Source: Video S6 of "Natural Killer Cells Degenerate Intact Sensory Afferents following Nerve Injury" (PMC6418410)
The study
The authors injure peripheral nerves of adult mice and test how natural killer (NK) cells respond and what they do to sensory axons, using cultures, live imaging, cell depletion and behaviour.

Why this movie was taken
It is part of the description of YFP-labelled cells in the injured nerve of a living animal. An anaesthetised male NKp46-YFP mouse (8-9 weeks) is imaged by two-photon microscopy 3 days after sciatic nerve crush, with the nerve re-exposed and the objective placed 1-2 mm distal to the crush. Green is YFP in cells of the NKp46 (Ncr1-Cre) lineage: NK cells and some other innate lymphoid cells. Axons are not labelled. Some mice received red dextran to show vessels; no red is visible in the frames checked. Single panel. Methods give stacks of 25 sections, 2 µm apart (50 µm deep), every 30 s, rendered as 2D video. The printed clock runs from 0 to 60 min. Scale bar 20 µm.

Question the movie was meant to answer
What shape do the YFP-positive cells have within the injured nerve, and do their shape or position change over time?

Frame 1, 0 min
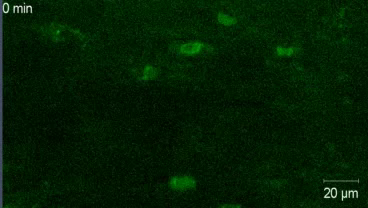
Three days after crush, the nerve just distal to the injury holds scattered single cells of the NKp46 lineage, most of them probably NK cells that entered from blood. From other work, this is when cut-off axons are fragmenting by Wallerian degeneration, Schwann cells are dedifferentiating, and a leaky blood-nerve barrier admits leukocytes. NK cells are cytotoxic lymphocytes: they crawl by actin-driven protrusion, test surfaces through activating and inhibitory receptors, and stop to release perforin and granzymes where activation wins. Stressed sensory neurons can display ligands for the activating receptor NKG2D, making axons possible targets. The hour of imaging asks whether these cells patrol, change shape or stay put.

At the start, about five clear cells lie well apart, without clustering. Most are compact, with bodies roughly 10-15 µm long; several are elongated in a similar direction, perhaps squeezed between parallel fibres, though axons are unlabelled. In the close-up, one cell has a YFP-rich rim around a dimmer centre, possibly the nucleus, and faint extensions at both ends; its neighbour is rounder, with a short projection. A dimmer, irregular, branching profile lies farther off and could be a spread-out cell, another innate lymphoid cell or autofluorescent debris. One frame cannot show motility, and contact with axons cannot be judged.

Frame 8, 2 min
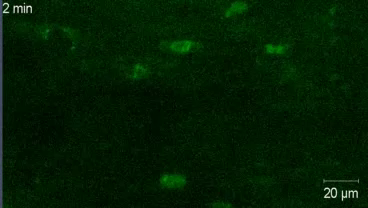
One NK-lineage cell is crawling while its neighbours hold their places. The cell at the upper edge advances about 10-12 µm relative to the others, roughly a body length in about two minutes. It goes from bean-shaped to two-lobed by 1 min, then becomes a longer body tilted along its path. This is probably amoeboid migration: actin pushes out a front, the body squeezes through a gap, and myosin contraction pulls up the rear. A pace of some 4-6 µm/min fits NK cells crawling in other tissues. Its path runs oblique to the long axes of its neighbours, so it is not confined to one track.

The other compact cells shift together by about 5-6 µm, which is nerve drift rather than migration, and their outlines barely change. They may be held by adhesion, engaged with a target or simply pausing. The dim branching profile varies back and forth, so its arms cannot yet be called active.

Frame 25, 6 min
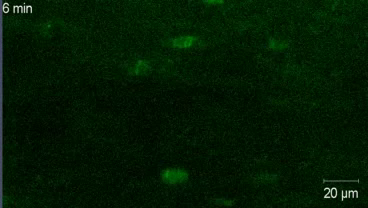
The crawling NK-lineage cell reverses: after about 3 min it abandons its outward course and walks back along its neighbours' long axes, while they stay anchored. It first stretches to about 14 µm along its path, then within half a minute the outward end is drawn in and the body becomes compact and rounded, with its centre about 6 µm back. From 4-5 min it lengthens again and covers about 10 µm more, leaving it some 13 µm from where it stood at 2 min relative to the central cell. Measured along the path, its pace is about 5-6 µm/min. The first front probably collapsed under myosin contraction and a new actin-rich front formed at the former rear; an obstacle or the loss of a local cue could prompt that. The path may follow a gap between fibres, which are unlabelled, and the field edge clips the outline near 3 min and from 5 min.

The other compact cells keep their mutual spacing to within about 1 µm, and the central cell retains its dim centre and tapered ends. Such arrest fits firm adhesion or a lasting contact, but the movie cannot show whether they are killing anything. The two-lobed cell and one arm of the branching profile fade while a faint deeper or shallower cell brightens, so a focal shift is likelier than retraction or death.

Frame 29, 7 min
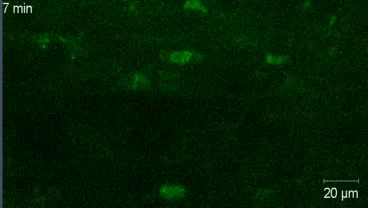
The NK-lineage crawler keeps patrolling, while its neighbours remain arrested. Relative to them it shifts by up to about 9 µm along their long axes, more in the second half-minute, although the field edge hid much of it at first, so that speed is approximate. It now shows a wedge-shaped body narrowing to a short tail on the side it has left. This probably reflects a polarised amoeboid cell, with a broad actin-driven front and a rear still to be pulled in by myosin, but the edge still clips the outline.

The other compact cells move together by about 8-9 µm with the nerve and keep their spacing to within about 1 µm. The two-lobed cell and the arms of the branching profile reappear in place, supporting a focal shift over death or retraction. The cell beside the central one now shows a rim around a dimmer middle, possibly its nucleus, without clear protrusion. Neither motility state identifies a target.

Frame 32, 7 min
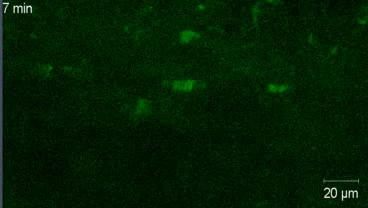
The NK-lineage crawler keeps migrating while its neighbours stay arrested. Relative to the central cell it advances roughly 5 µm in one step of the recording, again mostly along its neighbours' long axes. This continues its recent course, although clipping of the earlier outline makes the distance approximate. Now wholly in view, it has a compact body and a short, narrow tail trailing on the side it has left. That supports the earlier reading of a polarised amoeboid cell, probably with actin pushing the broad front and myosin retracting the rear.

The whole nerve slides about 16 µm, so the compact cell at the lower edge leaves the field and small or elongated YFP-positive profiles enter opposite; neither shows departure or recruitment. The remaining compact cells keep their spacing to within about 2 µm. The central cell looks flatter with a sharply cut edge, probably distortion from movement during scanning, and its faint end extensions persist. What holds these cells in place remains unresolved.

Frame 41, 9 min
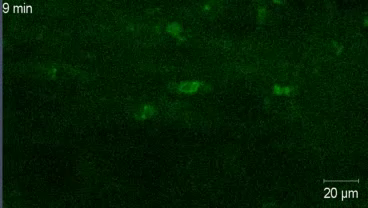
The NK-lineage crawler turns while it migrates, and its rear is slower to follow than its front. Relative to the central cell it covers about 12 µm in roughly two minutes, first along its neighbours' long axes, then veering obliquely away from the central cell. Its trailing tail becomes a small knob joined by a neck. At the turn the cell bends into two unequal lobes, and it ends as a rounded body towing a thin tail. That tail is probably a uropod: actin pushes the front into a new gap, while myosin and lingering adhesion delay the rear's release. An unseen obstacle or a local chemokine cue could have caused the turn.

The arrested cells keep their spacing to within about 2 µm. The central cell's rim and dim centre sharpen again, supporting the idea that its flattening was movement distortion. Its lower neighbour now shows brighter spots and a short projection, either slight remodelling in place or better focus.

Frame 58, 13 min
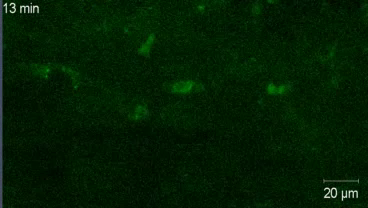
The NK-lineage crawler turns again, this time back toward the line of arrested cells, so it is probably searching rather than following one track. Relative to the central cell it first moves about 7 µm along its neighbours' long axes while its old tail shortens and the body rounds up, as if the rear were finally released. From about 11 min it bends into an elbow: a new front points across those axes while the rear still lies along the old course. The rear then swings into line as a narrow tail, leaving a cell about 13 µm long with a broad leading end. The second leg covers some 11-12 µm at a mean of about 5 µm/min, but each half-minute step is shorter than the last, from about 4 µm to under 1 µm, so the cell is losing speed as the interval ends. Actin probably builds a new front sideways before myosin draws the rear through; what prompts the turn and the slowing is not visible.

The arrested cells keep their spacing to within about 1 µm. The lower neighbour's internal bright spots shift slightly without displacing it. The branching profile's spotted, arched arm becomes clearer, but focus could explain this, so growth remains unproven.

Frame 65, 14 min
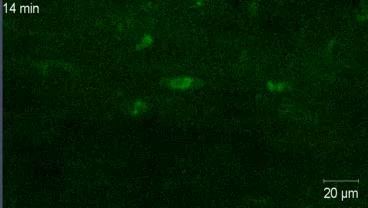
The NK-lineage crawler makes one last stretch and recoils, ending almost where it began, and it may be starting to reverse polarity. For the first minute its leading end pushes on by some 3-4 µm while the rear holds its place, so the cell is drawn into a thin, even rod about 15-16 µm long, tilted closer to its neighbours' long axes. By 14 min, within half a minute, the leading end has partly withdrawn to a narrow tip and the bulk lies at the former rear, shortening the cell to roughly 10 µm. Its centre goes out about 3 µm and comes back 3-4 µm relative to the central cell, so a cell that had been walking makes no net progress. The rear was probably still adherent, so the actin-built front stretched the cell against it until the front lost hold or support and myosin contraction pulled the contents back. The same sequence preceded its turn-back at 3-4 min, which is why a reversal is possible now; a tip slipping out of focus could look similar.

The arrested cells keep their spacing to within about 1 µm. The lower neighbour's signal stays split into two patches, perhaps remodelling in place. The branching profile fades, again probably from focus.

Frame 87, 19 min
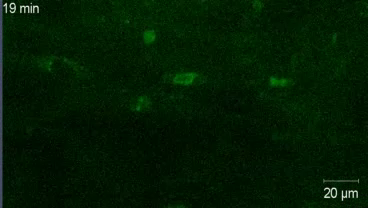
The NK-lineage crawler stops and rounds up, so its earlier patrol gives way to an arrest of about five minutes. By 15 min its narrow tip has been drawn into the body. It then stays compact, about 7-9 µm across with no obvious front or tail, wobbling 1-2 µm relative to the central cell but ending within 1 µm of where it began. Sustained movement back never followed, so the possible reversal of polarity is better read as a collapsed front and lost polarity, with cortical tension probably rounding the cell. It may be pausing before choosing a new direction. Alternatively, activating receptors may have delivered a stop signal at a contact, but no target is labelled. Travel in depth, seen end-on, could also look like this.

The other arrested cells keep their spacing to within about 1-2 µm, and the central cell's faint end extensions persist. The branching profile's spotted, arched arm returns from 17 min, again consistent with focus rather than growth.

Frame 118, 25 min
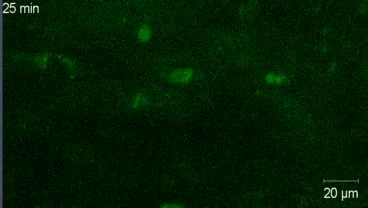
The former NK-lineage crawler stays parked, so its stop has now lasted about 10 min and looks more like a sustained arrest than a brief pause between steps. It keeps a smooth, round outline about 8-9 µm across with no lasting front or tail, and ends within about 1 µm of its starting place relative to the central cell. Without a polarised actin front, cortical tension probably keeps it round. A lasting contact could hold it, but in other tissues NK cells often flatten or spread against a target, and no such flattening shows here. Stress from imaging or rounding before division are also possible, though it neither blebs nor divides.

The other arrested cells keep their spacing to within about 1 µm. The central cell's rim and dim centre blur, then sharpen by 24 min, and the branching profile fades and returns, both probably focus. Near 21 min a very faint thread shows between that profile and the lower neighbour, then is lost. As the nerve drifts back, the compact cell carried out of the field at 7 min shows again at the lower edge, in line with its old position relative to the central cell: it is a stationary cell returning to view, not a recruit.

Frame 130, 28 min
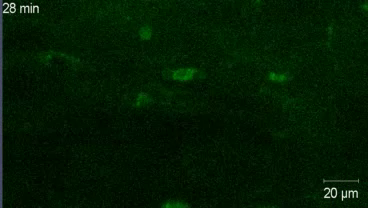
The NK-lineage cells all stay arrested, and the former crawler's stop now lasts about 13 min. It remains round, about 7-8 µm across with no front or tail, and ends within 1 µm of its starting place relative to the central cell. It dims slightly without blebbing or breaking up, so a small focal shift or bleaching is likelier than loss of YFP through membrane damage. The two-lobed cell and the lower neighbour also keep their spacing to within about 1 µm.

The central cell's dim extensions become clearer at both ends from about 26 min, giving a spindle roughly 25 µm long around a bright body of about 14 µm. Migration would usually favour one end, so their appearance together, without displacement, suggests better focus on thin cytoplasm already there. The cell is probably stretched along a gap between fibres, perhaps adhering to one, but the dim ends could also belong to an adjacent structure. The branching profile thins to a fainter arch, again consistent with focus.

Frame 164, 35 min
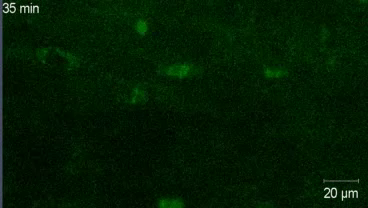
The NK-lineage cells all stay parked, and the former crawler's stop now lasts about 20 min. It wobbles up to about 2 µm across its neighbours' long axes near 33 min, then falls halfway back, so it has not resumed walking. Its outline shifts between round and slightly oval, probably from minor cortical tension changes, without a lasting front. Its YFP signal recovers after the earlier dimming, so its membrane is probably intact and focus explains that dip better than bleaching. A long-lived contact could hold it, although in imaged tumours NK cells often touch targets only briefly; lost guidance cues or imaging stress remain possible.

The other arrested cells keep their spacing to within about 1 µm. The central cell's dim ends persist through most of the interval while its rim stays sharp, consistent with a stable spindle; only the rim blurs at 35 min. The branching profile fades at 33 min and returns with two arms, again probably focus.

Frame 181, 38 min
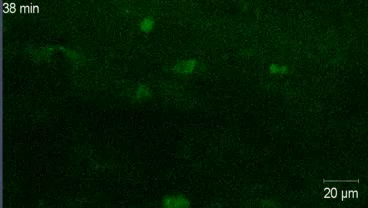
The NK-lineage cells remain arrested, with the former crawler's stop now at about 23 min, longer than the roughly 14 min for which it was seen walking. It ends within about 1-2 µm of its starting place relative to the central cell. The slight taper at one end at 35 min is gone by 37 min, leaving it round and about 8 µm across, so that taper was probably a brief cortical fluctuation rather than a new actin front. Its steady YFP signal and smooth outline give no sign of blebbing or lysis, but do not show why it stopped.

The other arrested cells keep their spacing to within about 2 µm. The central cell looks wedge-shaped near 37 min, regains its spindle form with both dim ends at 38 min, then looks blunt again without advancing; movement or focus explains this better than repolarisation. The branching profile's arch loses its bright spots and blurs, again probably focus.

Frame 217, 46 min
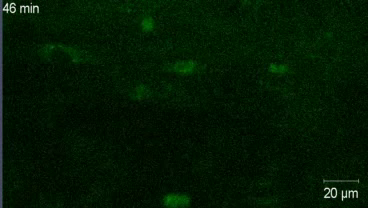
The NK-lineage cells remain arrested, and the former crawler's stop has now lasted about 31 min, roughly twice its earlier walk. It stays round, about 8 µm across, and ends within 2 µm of its starting place relative to the central cell and within 1 µm relative to the two-lobed cell. With no new front, it probably remains unpolarised, but prolonged arrest alone does not show engagement or killing. The central cell stays a spindle whose rim and dim middle sharpen, then blur in place.

A faint, spotted thread some 20-30 µm long runs from the branching profile toward the lower neighbour at 39-40 min, is lost by 41 min, and is faintly seen again at 43 min. It lies on the same course as the faint thread glimpsed near 21 min, so it is most likely a standing structure crossing focus rather than a process growing and retracting. It could be a thin cell process or autofluorescent matrix, and does not establish contact. The lower neighbour's bright streak comes and goes similarly.

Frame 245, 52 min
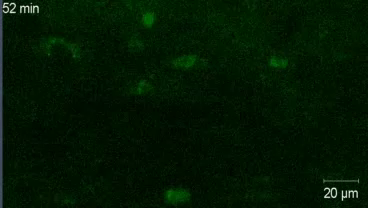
The former NK-lineage crawler is still arrested about 37 min after it stopped, while a dim, YFP-positive profile comes into view nearby. The profile appears at 49 min, roughly 15 µm from the crawler, and remains to 52 min as a diffuse patch about 8-10 µm across. It shifts by up to about 5 µm but ends partly back, without a clear front or tail, so sustained crawling is not shown. The branching profile fades as it appears, suggesting a focal shift, yet returns at 52 min while the new profile persists. A cell may therefore have climbed or dropped into the imaged depth, but a tilt of the nerve could also expose one already there, so recruitment is unproven.

The crawler stays round, about 8 µm across, and ends within 1 µm of its place relative to the central cell. The other compact cells also keep their spacing to within about 1 µm. The lower neighbour's internal streak brightens and shifts without displacing it, either from slight remodelling or from focus.

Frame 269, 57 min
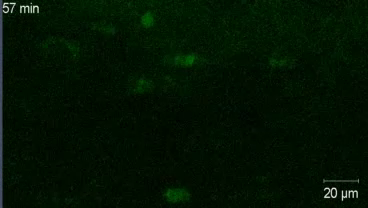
A second NK-lineage cell is walking. The dim profile that appeared at 49 min moves about 20 µm relative to the central cell in some four minutes, mainly along its neighbours' long axes with an oblique drift. Such a long, directed shift past stationary neighbours shows a motile cell rather than debris or a tilt of the nerve. Its pace, near 5 µm/min, resembles the first crawler's, with its fastest step between 53 and 54 min. It changes from a diffuse patch to a tilted oval and a small compact body, stops advancing at about 56 min, and by 57 min is a thin streak roughly 13 µm long that reaches back along the way it came. These are probably amoeboid cycles of extension and contraction, although changing depth also alters its outline.

It moves away from the former crawler without visible contact, never nearer than about 14 µm between centres. That crawler stays round, about 42 min after stopping. Because another cell walks in the same nerve, general imaging damage becomes a weaker explanation for the arrest, and local adhesion or cell state a likelier one. The other compact cells keep their spacing to about 1 µm. The two-lobed cell dims in place; the tissue background fades as well, so this is probably general signal loss plus focus.

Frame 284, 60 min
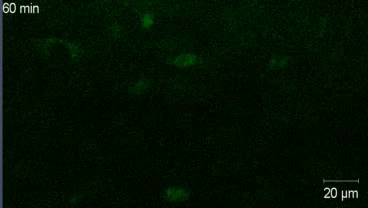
The second NK-lineage walker doubles back and then stalls. Between 57 and 59 min its thin streak shortens to a dim patch about 8 µm across: the far end is drawn in by some 10 µm, while the end nearer the former crawler edges forward by about 4 µm. Its centre is thus carried roughly 7 µm back along its own track relative to the central cell, and then stays within about 2 µm. The old front was probably abandoned and myosin contraction gathered the body toward a new leading end, much as in the first crawler's turn-back. It grows very faint; the whole tissue is losing signal by now, so this need not mean that it is leaving the imaged depth. It remains about 18-19 µm from the former crawler.

That crawler is still round, about 45 min after stopping. The lower neighbour becomes dimmer and more obliquely elongated, moving only 2 µm or so, which is slight remodelling, focus or the general fading. The central cell keeps its spindle form.

Over the hour, most cells are compact or spindle-shaped and stationary, while two walk in bouts at roughly 5 µm/min, each turning back at least once. Both motility states coexist in the injured nerve, but with axons unlabelled, neither demonstrates axon contact or killing.

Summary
Three days after crush, NK-lineage cells just distal to the injury sit mostly as scattered, stationary single cells, while a few walk. From 0 to about 14 min one cell patrols at about 5-6 µm/min along its path, reversing after 3 min, turning twice more and ending about 40 µm from its start relative to the central cell. It probably moves in amoeboid cycles, with actin pushing the front and myosin pulling in a lagging tail. It slows from about 11 min; at 13-14 min its front stretches against a held rear and collapses, and it rounds to about 8 µm and stays parked to 60 min. A second cell comes into view at 49 min, walks about 20 µm between 52 and 56 min, then doubles back by 7 µm or so and stalls. The other compact cells keep their spacing to within about 2 µm despite nerve drift. In other work NK cells crawl, test surfaces and stop where adhesion or activating signals hold them; here the cause of arrest, any axon contact and any killing are not visible.

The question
Partly answered. Most YFP-positive cells are compact ovals or spindles about 10-15 µm long, often aligned; the central cell has dim tapered ends (0, 19, 60 min). One profile is spread and arched, and may not be an NK cell. Position and shape change in a minority: the crawler goes from bean-shaped to wedge with tail (0, 7 min) to round (19, 38, 60 min), and the second walker changes outline as it moves (52-59 min). The others hold position, with only slight reshaping. Fine shape changes are uncertain because the nerve moves, focus shifts and the whole field fades, most steeply in the last ten minutes; this flattened view also hides depth. Few cells were sampled, in one animal.

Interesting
1. The first walker stops for 45 min while another cell later walks about 15 µm away. Arrest could be a local contact or a change in cell state. The arrest is clear, its cause unknown. Whether either walker lies between fibres or on a vessel wall is also unknown: neither moves like the YFP cell in the companion vessel movie, which travels about 20 µm in 3 s before stopping, but NK cells crawl inside lung capillaries at about 5-8 µm/min (PMC8849286). Label axons and vessels and add a calcium reporter, then block NKG2D or integrins.

2. The central cell has a YFP-rich rim around a moderately dimmer middle about 5 µm long. That size would suit a nucleus, but soluble YFP normally enters nuclei, so the middle could instead be a vacuole, or an unlabelled fibre or fragment that the cell wraps or engulfs. The rim is repeatable; its meaning is a guess. Nuclear dye, axon and myelin labels with high-resolution stacks would distinguish these.

3. The branching profile repeatedly forms an arch around a dark space roughly 10 µm wide (38, 60 min), and a faint thread from it toward the lower neighbour shows along one line at 21, 39 and 43 min. It could be an innate lymphoid cell draped over a small vessel or myelin debris, or autofluorescence. Confidence is low. Test with dextran, spectral imaging and staining for NK, innate lymphoid and macrophage markers.

